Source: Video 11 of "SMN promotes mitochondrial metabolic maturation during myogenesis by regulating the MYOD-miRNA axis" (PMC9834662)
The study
The authors examine what the protein SMN, deficient in spinal muscular atrophy (SMA), does in skeletal muscle differentiation, using human iPSCs, mouse C2C12 cells, and muscle stem cells from neonatal Δ7-SMA model mice.

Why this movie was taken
It is one of a set comparing myotubes from wild-type mice, Δ7-SMA mice, and Δ7-SMA mice with added microRNAs. Here, muscle stem cells from the gastrocnemius of a Δ7-SMA mouse were given miR-1 and miR-206 by lentivirus and differentiated into myotubes (2% horse serum, about 3 days). This is the raw image capture, a single grey panel without a colour marker, from a Sony SI8000 Cell Motion Imaging System; a separate movie shows the motion analysis. Such movies were taken under continuous square-wave electrical stimulation (25 V). The "ROI 0" label is in the corner. Frame interval, pulse timing and scale are not given.

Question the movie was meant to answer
Do these cultured myotubes move during electrical stimulation, and if so, where, when and how much?

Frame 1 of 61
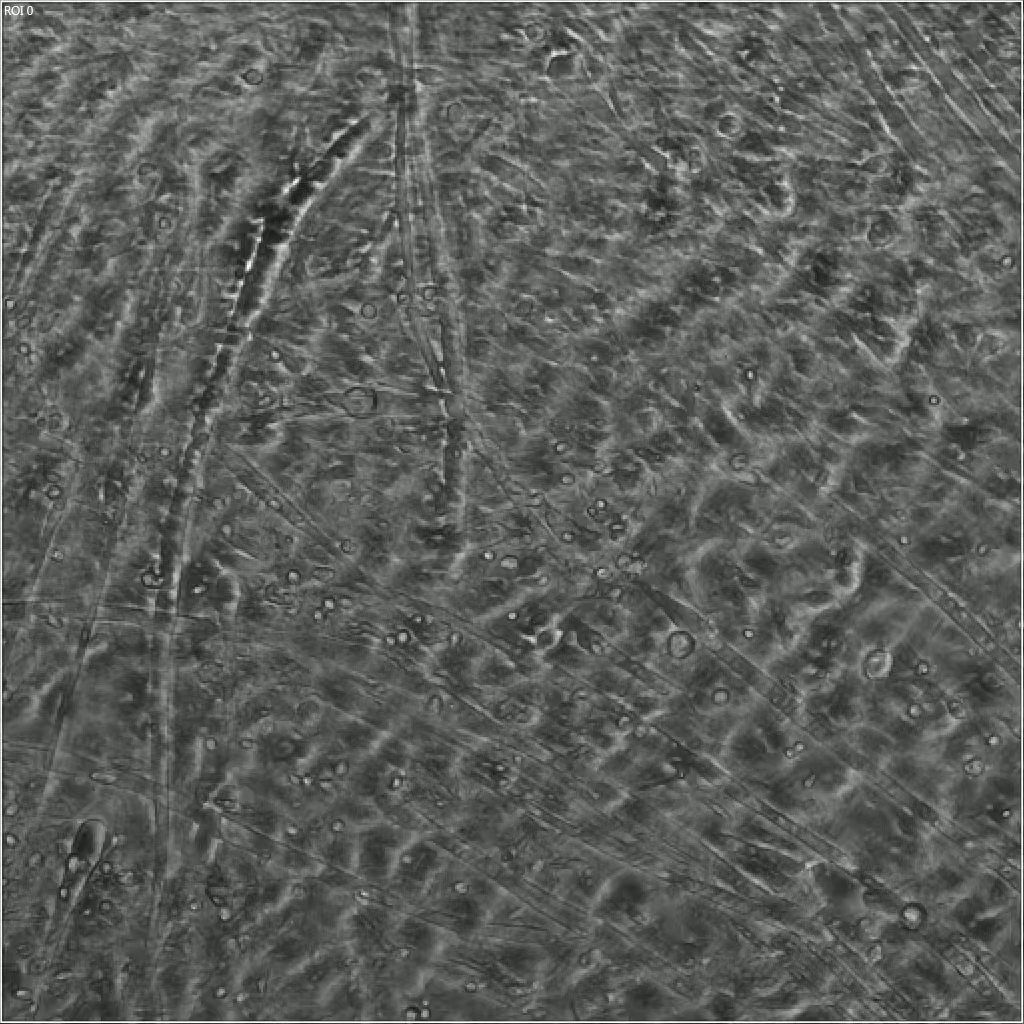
Gastrocnemius muscle stem cells from an SMA-model mouse have fused into long myotubes, which lie over and among a dense bed of flatter cells, probably unfused myoblasts or other mononucleated cells. The slender, nearly parallel tubes crossing the lower half, the group at the upper right and the long bundle running down from the top edge show that fusion and elongation have occurred despite low SMN. The thickest-looking tube curves down the left side, its upper end converging on that bundle; its strong contrast suggests a raised, rounded body. Scattered round profiles are probably loosely attached or dying cells.

In mature muscle, depolarisation makes Cav1.1 open RyR1, and the released calcium lets myosin pull on actin; calcium reuptake by SERCA then allows relaxation. Field pulses therefore test whether these tubes have built that whole chain, not just fused. miR-1 and miR-206, known from other work to promote myogenic differentiation, were added here to ask whether they support function when SMN is scarce.

A single frame cannot distinguish rest from contraction. The ragged edges of the curved tube could reflect motion during capture, but could equally be image processing, and no sarcomeres are resolved. This frame serves as the positional reference, not proven rest.

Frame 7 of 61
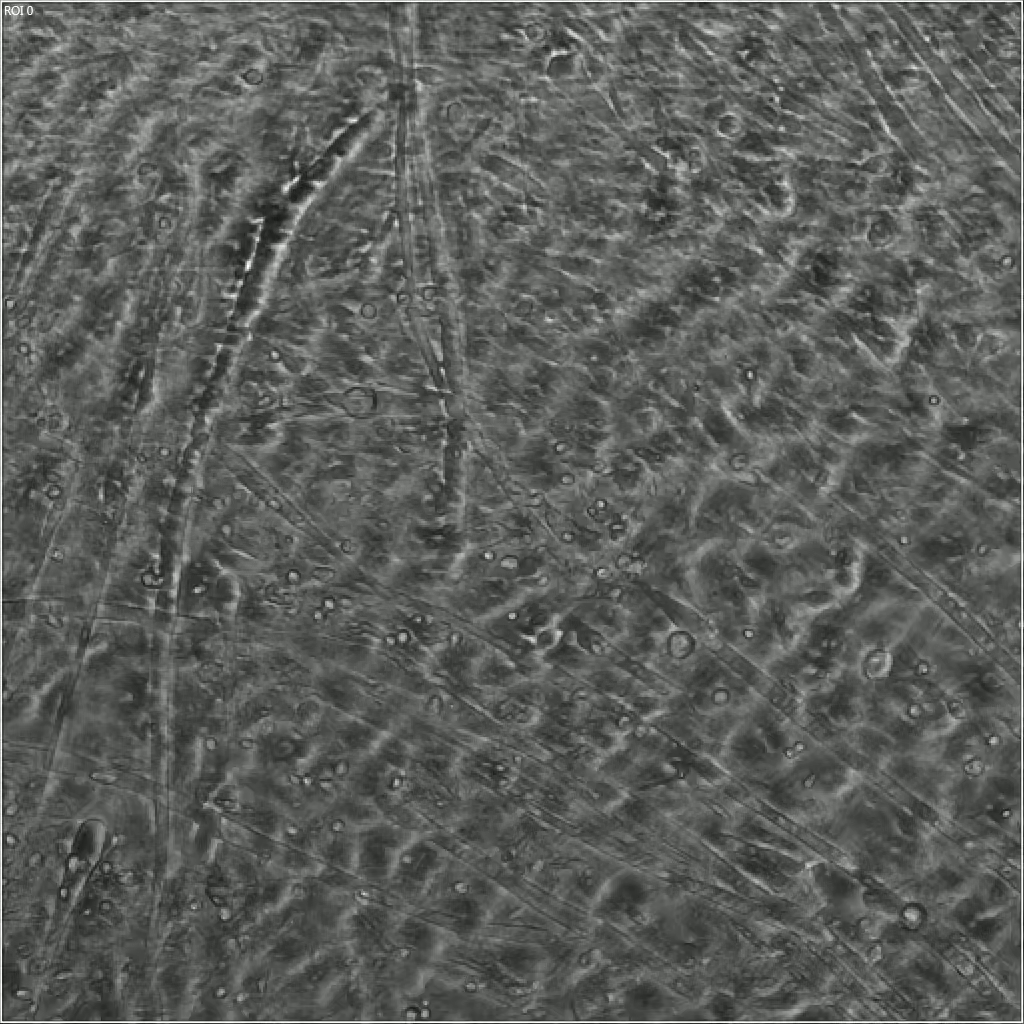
The curved myotube is finishing a relaxation. Over these six frame steps its upper end creeps back along its own axis toward the long bundle, by about a twentieth of the tube's width, and then slows to a stop, while the stretch around the spur moves much less. So the upper stretch lengthens slightly, as it would if SERCA were clearing calcium and myosin cross-bridges were letting go after a contraction that ended before the movie began. The first frame was therefore not rest.

The movement is small, but it is confined to the tube and runs along it, and the upper-right tubes do not share it, so it is not drift of the field. A slow elastic recoil of the tube's attachments would look the same, and calcium itself is not seen.

The tube's ragged edges keep almost the same pattern as the tip creeps back, which weakens the suggestion that they come from motion during capture; fixed surface texture or image processing fits better. No new contraction appears in this interval, so the other tubes are not yet tested.

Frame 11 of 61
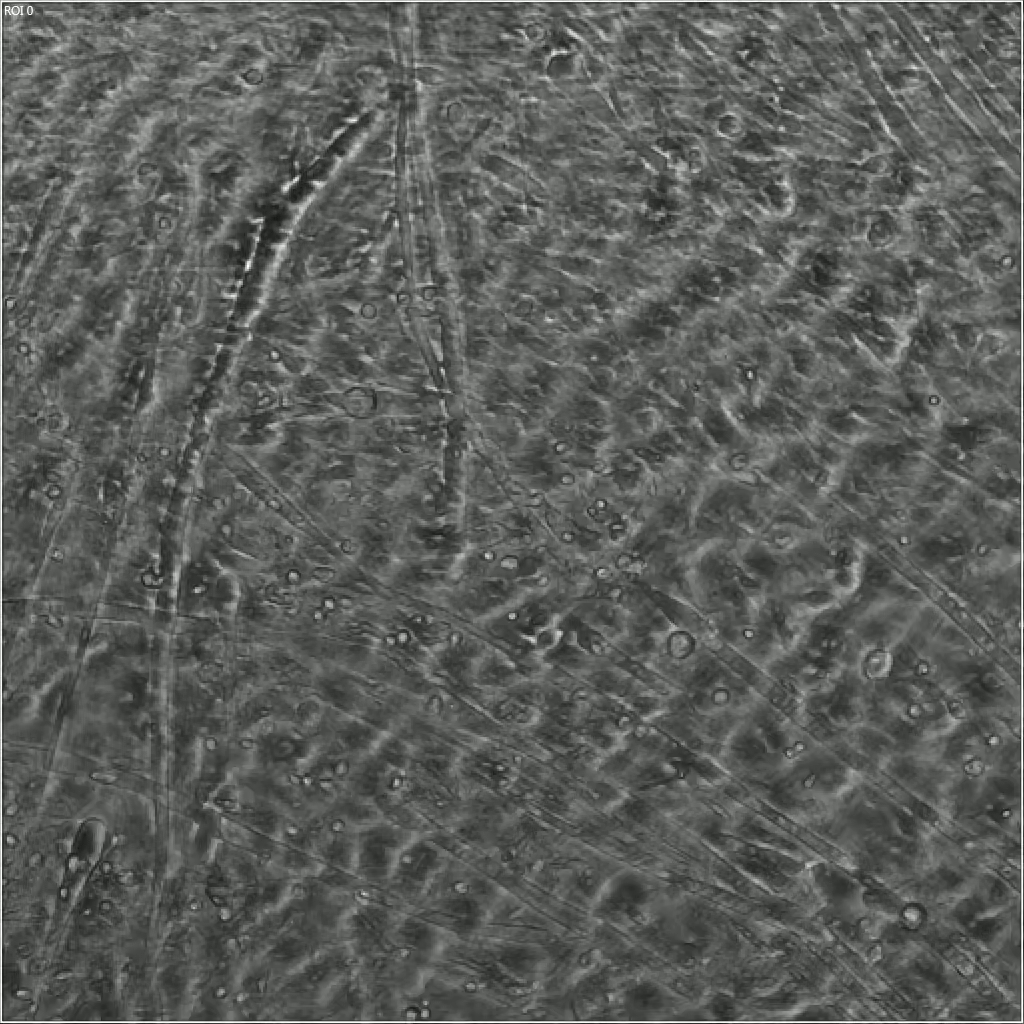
The myotubes are now at rest. The curved tube's upper end, which was creeping back toward the long bundle, has almost stopped, and the rest of the tube, the bundle and the flatter cells keep their places. This is what a tube should look like between contractions, with calcium back in the sarcoplasmic reticulum and few cross-bridges attached, although calcium and force are not seen.

A contraction held by closely spaced pulses would also look still, but the slowing creep that led into this pause looks like a relaxation running to its end, so rest is the better reading. The quiet is not evidence that excitation-contraction coupling is missing, since it may simply be the gap between pulses. This position gives a true resting reference for whatever the tube does next, and any benefit of miR-1 and miR-206 to contractility is still untested.

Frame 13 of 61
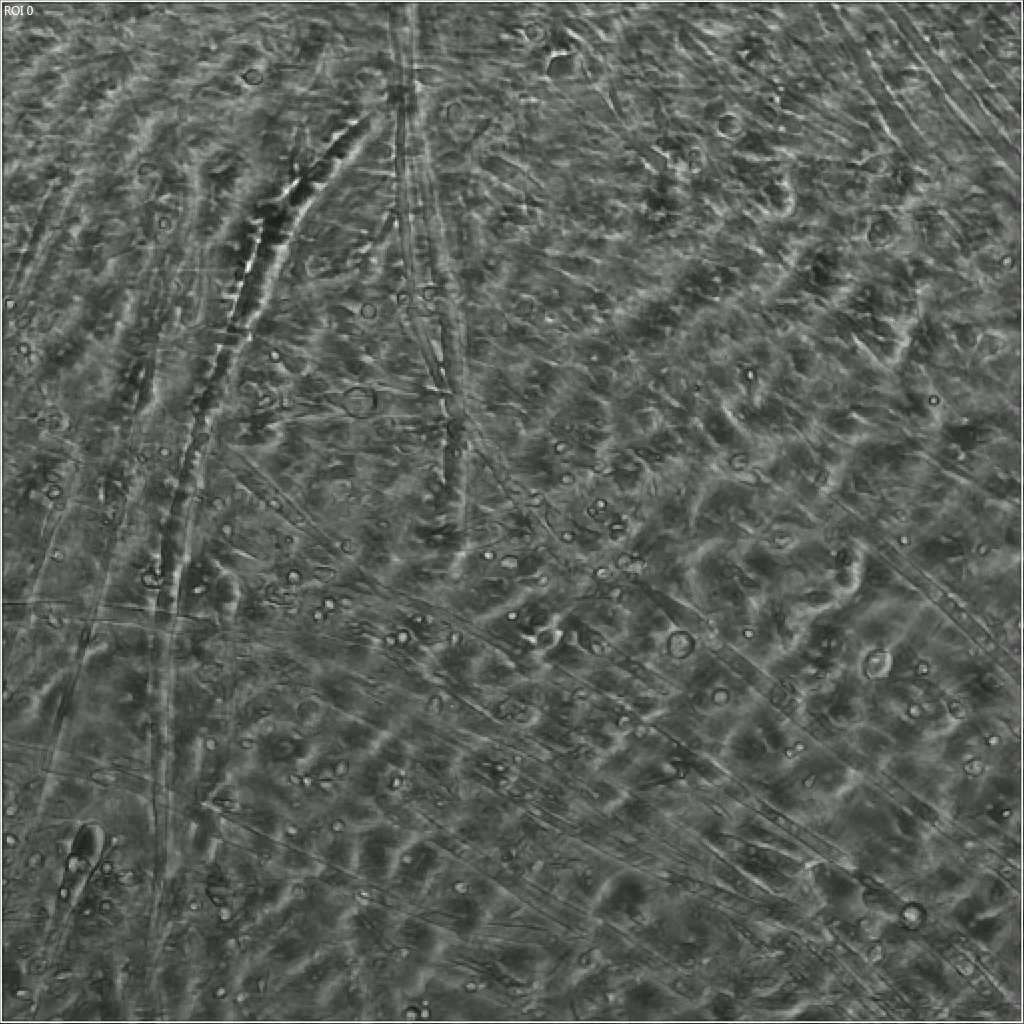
The curved myotube contracts. After its rest, the upper half abruptly slides down along its own axis, away from the long bundle, while the stretch at the spur follows by only about half as much, so the upper stretch shortens as myosin pulls on actin. Farther down, the tube shifts sideways toward the inside of its curve, as a bowed strand does when tension straightens it.

The response is not confined to this tube. Within the same one or two frames the lower end of the long bundle draws up toward the bundle's middle, and a short, blunt-ended tube beyond the curved tube's lower left side moves downward along its own length. These movements point in different directions, so one tube dragging everything is unlikely; probably several myotubes are activated together. Flatter cells beside the curved tube move slightly with it, probably dragged through shared adhesions. The tubes at the upper right stay still, which rules out drift.

Near-simultaneous onset in separated cells suggests a shared trigger such as a field pulse, but pulse times are not given. At least some SMA-model myotubes given miR-1 and miR-206 have working contractile machinery.

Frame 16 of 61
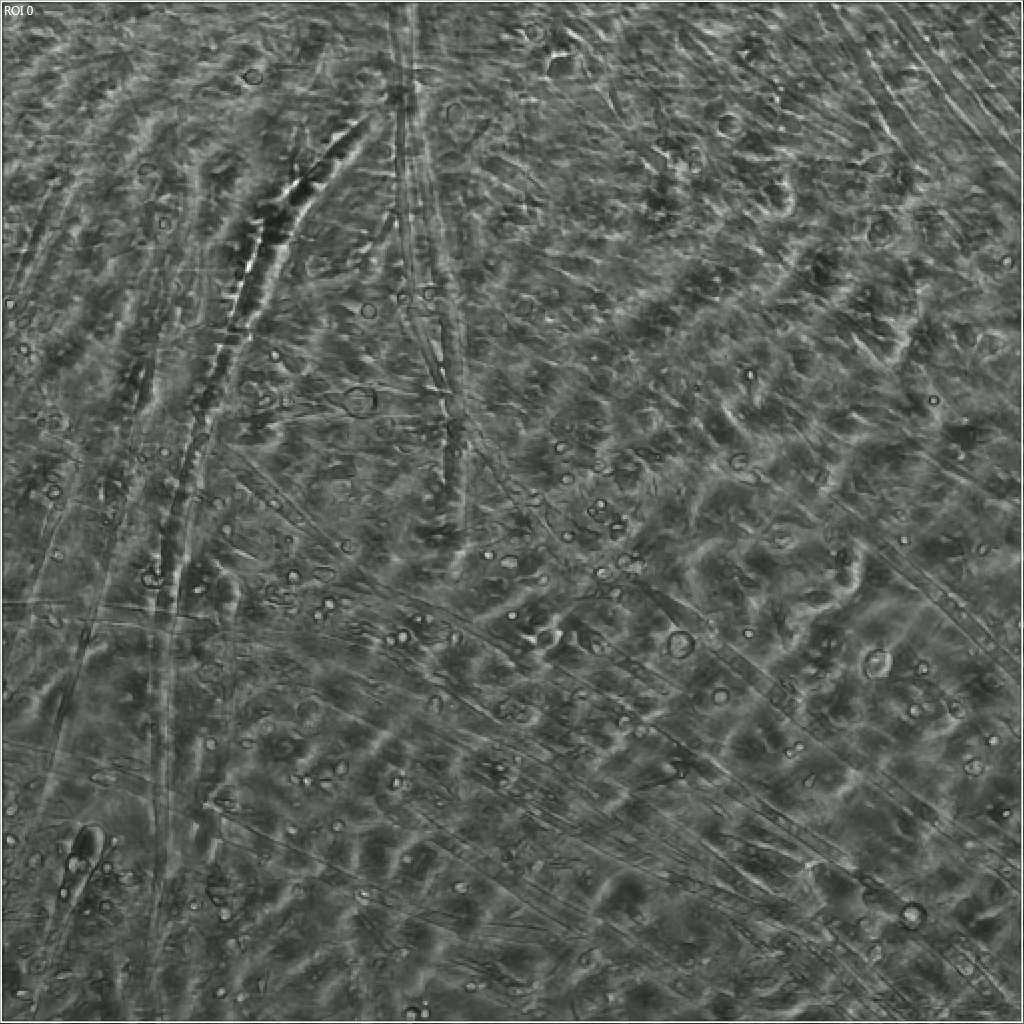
The curved myotube completes its pull and then begins to let go. After the abrupt slide its upper end keeps moving away from the long bundle for two more frames, more slowly, reaches its farthest point one frame before the latest, and has just started back. At its peak the upper end has moved about a tenth of the tube's width, and the stretch from tip to spur has shortened by roughly one and a half per cent.

The lower end of the long bundle and the blunt-ended tube to the lower left peak in the same frame and also turn back, and one slender tube in the lower half makes a barely resolvable shift a frame or two after the first slide. A fast rise, a short peak and a turn toward the start are the shape of a twitch: calcium release recruits cross-bridges quickly, and reuptake by SERCA then lets them detach. This weakens the idea that the slide was the release of an earlier held contraction. The tubes at the upper right remain still.

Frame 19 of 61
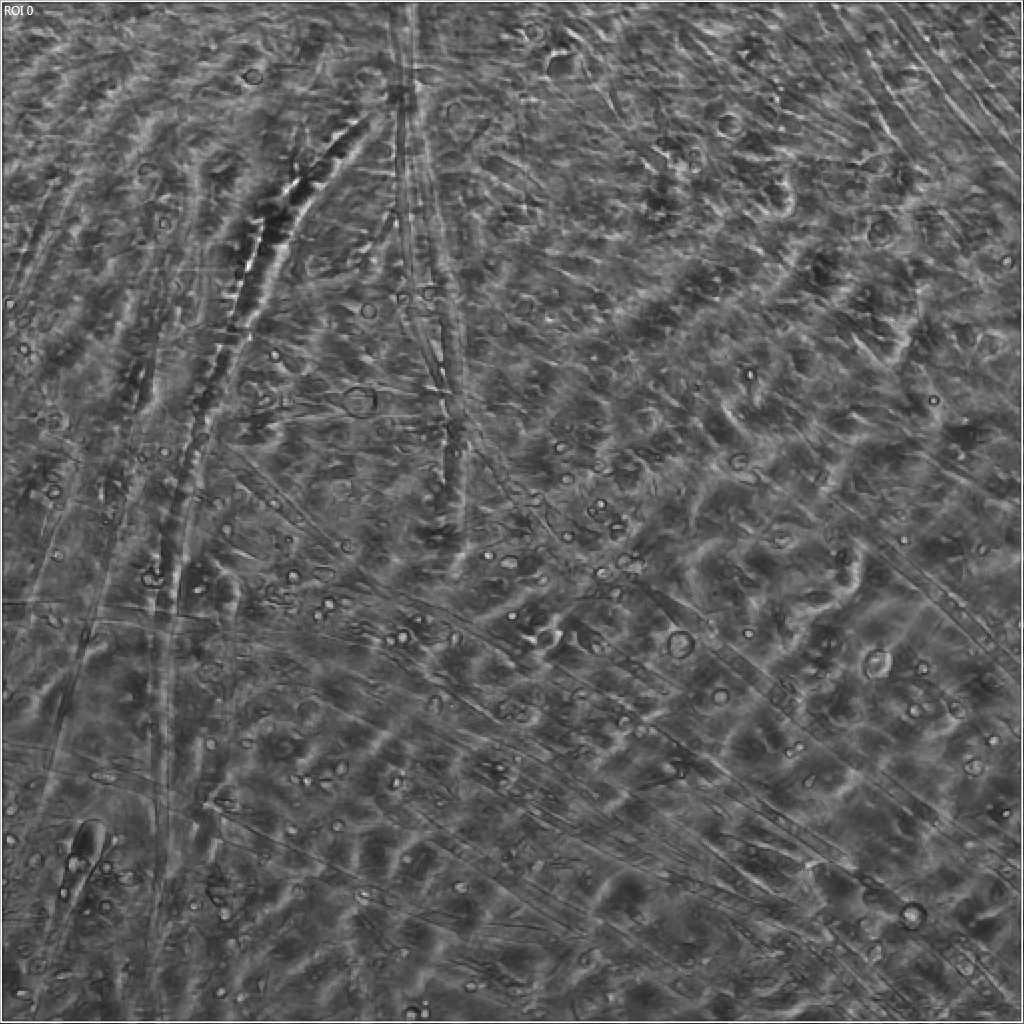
The contracted cells are relaxing, and not all at the same rate. The blunt-ended tube at the lower left and the lower end of the long bundle have returned most of the way to their starting places, and the lower part of the curved tube about two thirds of the way. The curved tube's upper end has given back only about a third of its slide, so its upper stretch stays shortened longest.

Relaxation in muscle follows calcium reuptake by SERCA and detachment of cross-bridges, and is expected to be slower than the pull, as it is here. The lag of the upper end could mean slower calcium clearance there, or simply that this raised, most displaced segment is loosely attached and recoils slowly; the movie reports movement only. With the flatter cells alongside easing back too, the movement reads as a contraction now passing, not a lasting slip of an attachment.

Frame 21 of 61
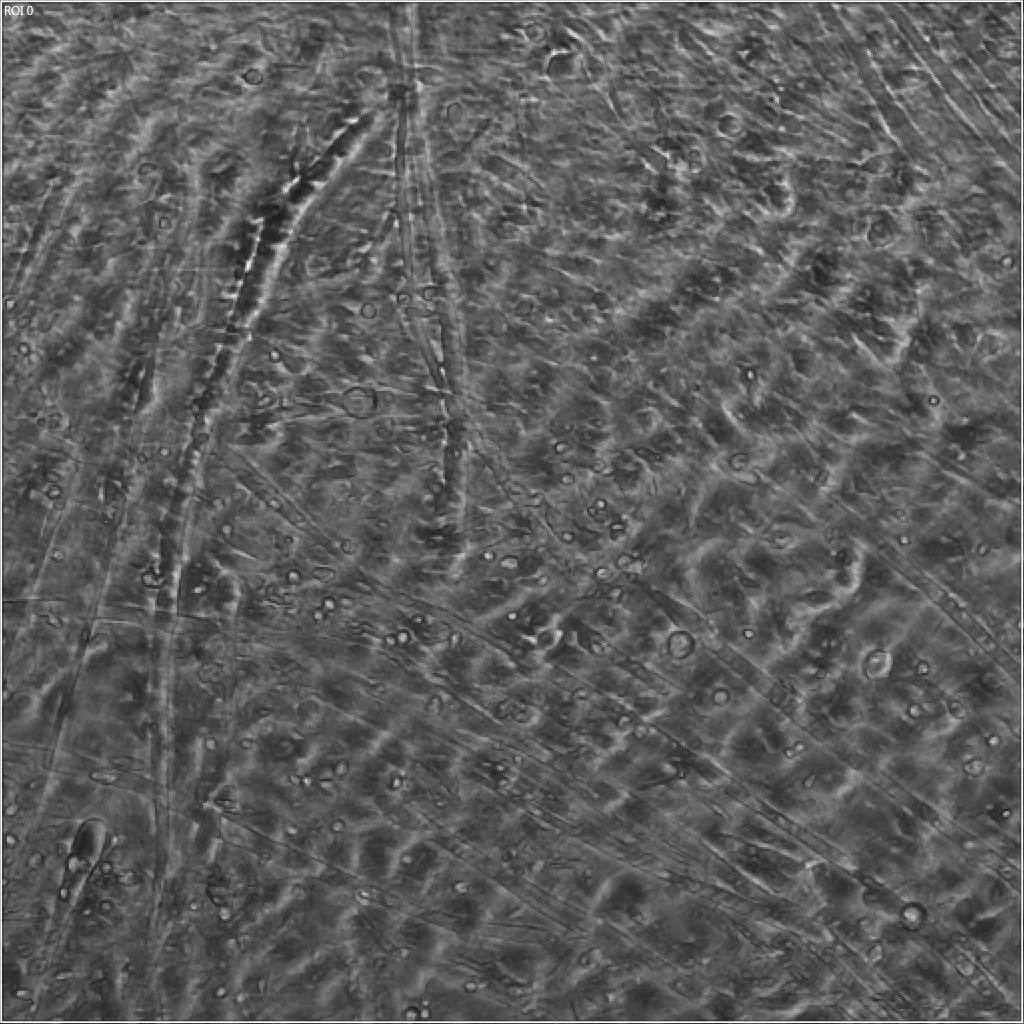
The curved myotube completes its relaxation. In these two frame steps its upper end slides back up along its axis toward the long bundle, covering most of the remaining distance, and the dark body beside the spur opens out again. The bundle's lower end, the blunt-ended tube and the lower part of the curved tube are already back, so the whole group is close to where it stood before the slide.

This closes one full contraction and relaxation. The tube must therefore have raised and lowered its cross-bridge force, which argues against both a permanent attachment slip and a release from a held contraction. The pull took about three frames and the return about seven, an asymmetry typical of muscle, where calcium release is faster than reuptake by SERCA. One cycle does not yet show whether it repeats at a fixed interval, as pacing would predict.

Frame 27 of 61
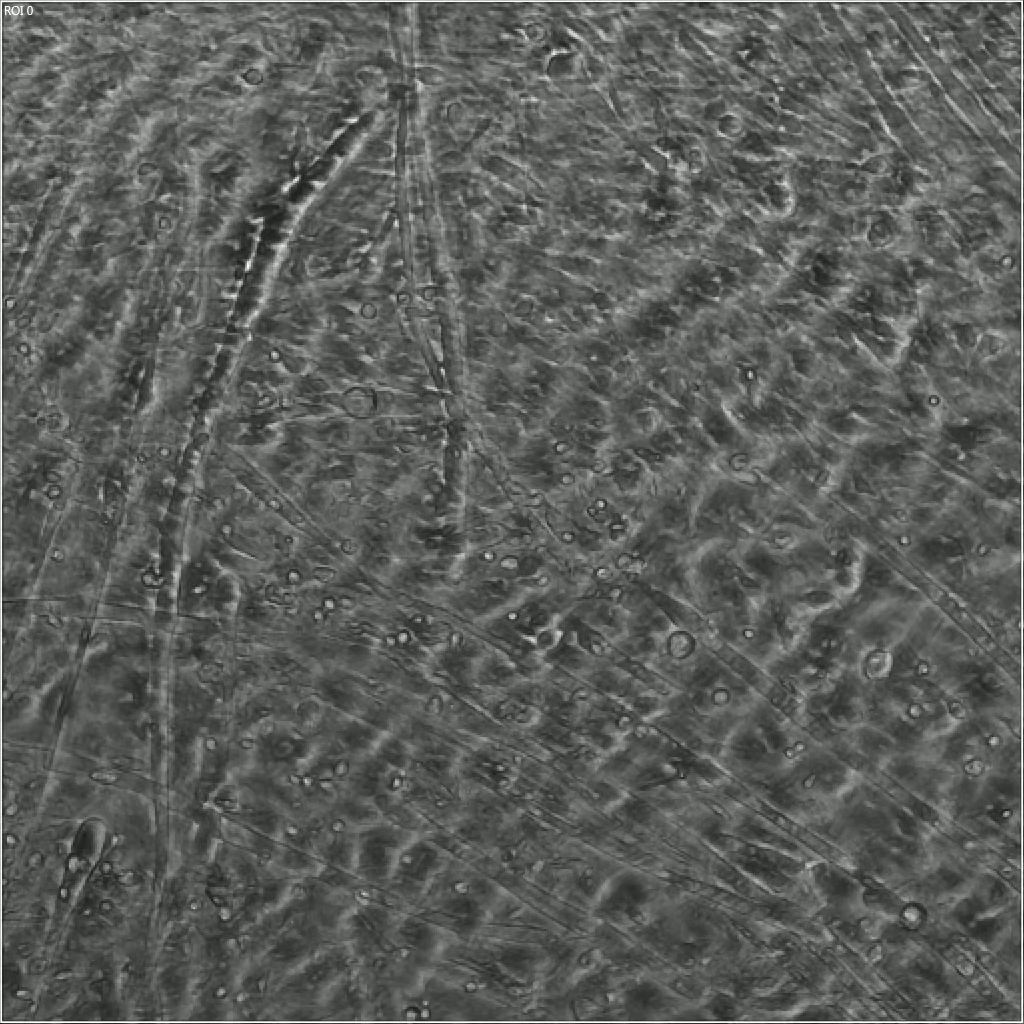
The myotubes are resting again. The curved tube's upper end settles the last small distance toward the long bundle and then stays put, and the spur, the bundle's lower end and the blunt-ended tube hold the positions they had before the contraction. Because the tube has come back to its starting place, this stillness is rest and not a sustained, shortened state, and no attachment has visibly slipped.

The quiet is what unfused twitches leave between them: calcium has presumably returned to the sarcoplasmic reticulum, and force has had time to fall before the next activation. It also means that pulses, if they are being given, are too far apart to fuse the contractions. The slender tubes and the flatter cells show nothing beyond this shared rest.

